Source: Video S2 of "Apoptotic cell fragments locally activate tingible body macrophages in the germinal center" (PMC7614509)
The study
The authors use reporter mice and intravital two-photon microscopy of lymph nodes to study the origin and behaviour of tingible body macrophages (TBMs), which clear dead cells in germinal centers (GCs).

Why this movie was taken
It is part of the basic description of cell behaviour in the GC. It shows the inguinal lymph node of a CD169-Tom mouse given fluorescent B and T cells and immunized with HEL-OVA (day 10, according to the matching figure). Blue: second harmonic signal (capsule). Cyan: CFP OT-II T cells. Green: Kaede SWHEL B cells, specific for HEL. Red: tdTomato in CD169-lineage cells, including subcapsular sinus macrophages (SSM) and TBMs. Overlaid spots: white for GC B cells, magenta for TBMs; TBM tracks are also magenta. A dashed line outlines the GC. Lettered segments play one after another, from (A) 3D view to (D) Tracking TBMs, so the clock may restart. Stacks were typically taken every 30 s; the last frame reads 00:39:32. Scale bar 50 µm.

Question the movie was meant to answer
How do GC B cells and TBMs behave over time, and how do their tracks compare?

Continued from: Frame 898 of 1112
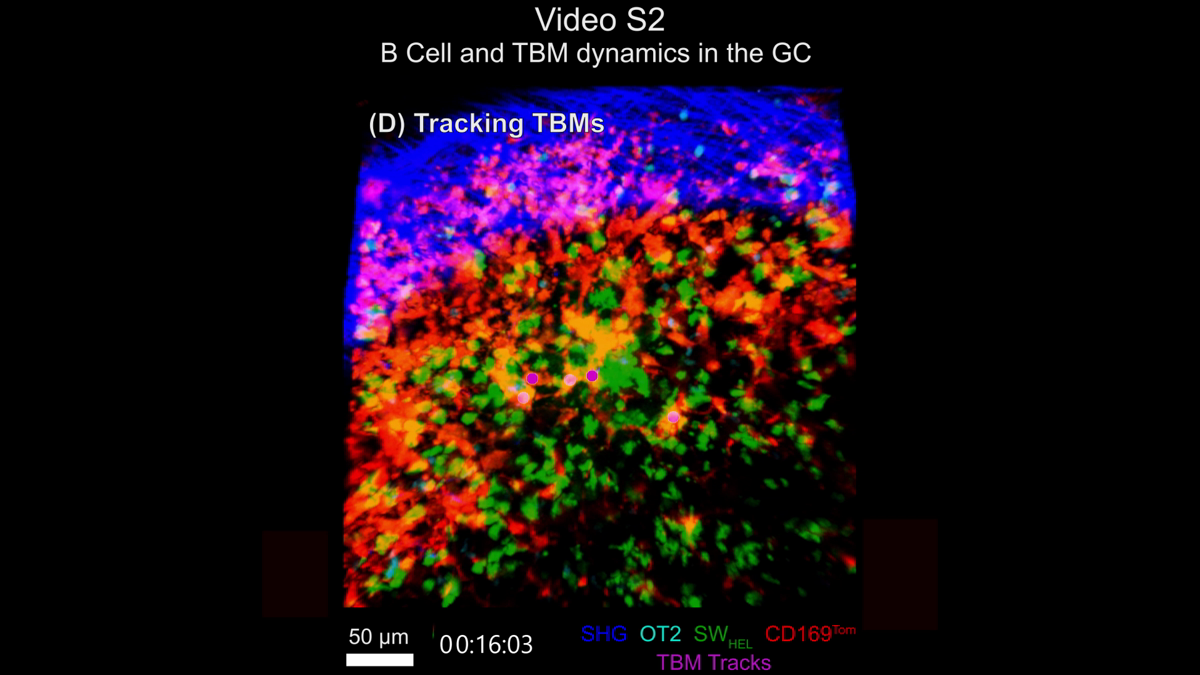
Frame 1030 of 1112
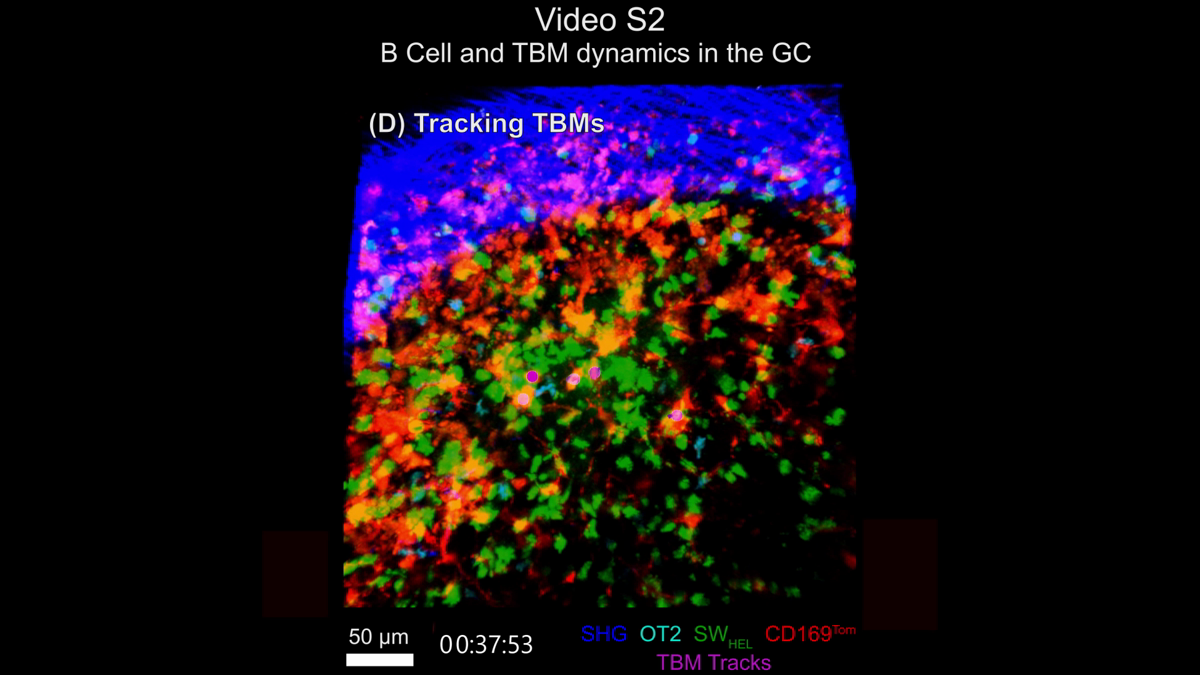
The germinal center's TBMs remain anchored for another 22 minutes while lymphocytes crawl among them. All five marked TBMs end within about 3 µm of where they were at 16 minutes, with little sign of travel in between. In the same recording, the longest separable B cell paths span roughly 30-40 µm, so the contrast is now direct, at least in the projected plane: dying B cells probably come within a TBM's reach rather than being sought out.

Staying put does not mean inactive. The separate TBM keeps its projection toward the capsule and the thin strand to its branched neighbour, while its edges change from one stack to the next. Kaede still overlaps its body, but the overlapping share falls from about 60% to 40%. B cells leaving its surface or digestion of B cell material could explain this, and neither capture nor breakdown is resolved. Thin tdTomato-positive processes also become clearer among the B cells, but few trace to a marked TBM.

An elongated OT-II cell passes between the clustered TBMs without visibly displacing them. The large unmarked double-positive patch shrinks and divides into lobes, fitting several stacked cells better than one.

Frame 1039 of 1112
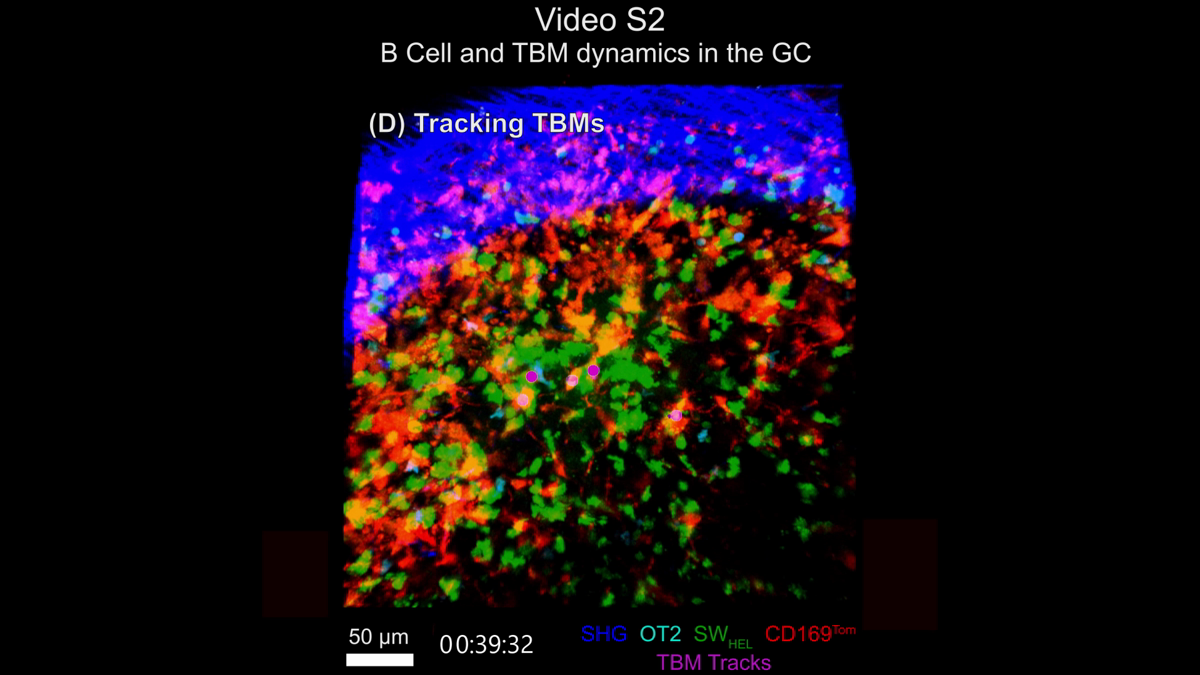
The germinal center's TBMs stay anchored to the end of the recording: over the last 100 seconds all five marked macrophages shift by no more than about 2 µm, and their short tracks barely emerge from the markers. The TBM bordering the B cell core ends furthest from its starting place, about 5 µm toward the capsule. Nearby Kaede-labelled B cells still change outline and position. A cell body that holds station while its targets circulate would suit local clearance, although no death or engulfment is resolved.

The OT-II cell among the clustered TBMs starts drawn out, becomes compact, then stretches again after shifting roughly 14 µm to lie beside one of them. This is probably the same movement noted during B cell tracking, now placed against a macrophage that does not follow. Their closeness in projection does not establish contact, and the T cell may simply be passing.

A thin strand carrying Kaede and tdTomato becomes clearer between the large unmarked patch and the nearest TBM. It could be a TBM process beside B cells, or a neighbour's arm.

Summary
Ten days after immunization, this germinal center sits beneath the capsule and a dense sheet of CD169-lineage macrophages. The turning volume and optical sections, which have no running clock, show TBMs embedded among Kaede-labelled B cells. In germinal centers generally, B cells compete for antigen and T cell help, many die, and TBMs engulf them.

Over 39.5 minutes, marked B cells crawl along bent, crossing paths without a shared direction, as in the random walk reported for GC B cells (PMC5165234). Most separable paths span about 5-25 µm and the longest roughly 30-40 µm. Five marked TBMs keep their bodies nearly in place, ending within about 5 µm of where they began. One bordering the B cell core jumps about 5 µm toward the capsule and back between roughly 10 and 14 minutes; another keeps a projection toward the capsule and a thin strand to a tdTomato-positive neighbour throughout. OT-II T cells become more evident in the core from about 30 minutes, and one moves among the TBMs near the end. The system probably works by circulation: lymphocytes wander while anchored macrophages wait within reach. No death or engulfment is resolved.

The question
The movie clearly answers how the tracks compare: GC B cells roam locally, whereas TBM bodies remain anchored. B cell tracks at 16 and 38 minutes (frames 622 and 754) wind through the tissue; TBM tracks over the same recording (frames 898, 1030 and 1039) stay within a few micrometers. The closing frames show the TBM tracks alone (frames 1041 to 1111), and each fits within about 10 µm. B cells moving past stationary TBMs argue against whole-tissue drift as the cause.

It answers TBM behaviour only partly. Five TBMs are followed, mostly in projection, so depth movement could be missed; some B cell tracks lie outside the outlined GC and many are short. tdTomato in the macrophage sheet falls to about half while Kaede and collagen signals hold, so bleaching or drift in depth limits what can be said about that sheet. Waiting for dying cells fits the anchoring, but capture is not seen.

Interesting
1. Kaede overlap persists at marked TBMs, notably the separate one, for nearly 40 minutes, rising to about 60% of its body near 16 minutes and falling to about 40% by the end. It could be retained B cell material, a held cell or successive contacts. Persistence is fairly certain; ingestion is not. High-resolution imaging with an apoptosis reporter and a pH-sensitive B cell label could distinguish these.

2. The separate TBM's main arms are stable: its projection and the thin strand to its neighbour last the whole recording, while its finer edges change. Arms might therefore be standing structures whose surfaces probe for corpses. I am confident of the persistence but unsure which cell owns the strand. Sparse, membrane-labelled TBMs could show whether arms extend toward dying B cells, and blocking actin remodelling in TBMs could test whether capture needs them.

3. Two tdTomato-positive rings, one about 40 by 25 µm and one about 50 µm across, lie at and just outside the capsule. The larger can be followed through several successive sections (frames 340 to about 400), where it opens into a cup and disappears, as a rounded shell would. Macrophages wrapping a fat cell, or fat cell autofluorescence, fit this better than a vessel running through the sections. The rings are clear; their identity is a guess. Lipid, vessel and macrophage stains, with a tdTomato-negative control, would settle it.

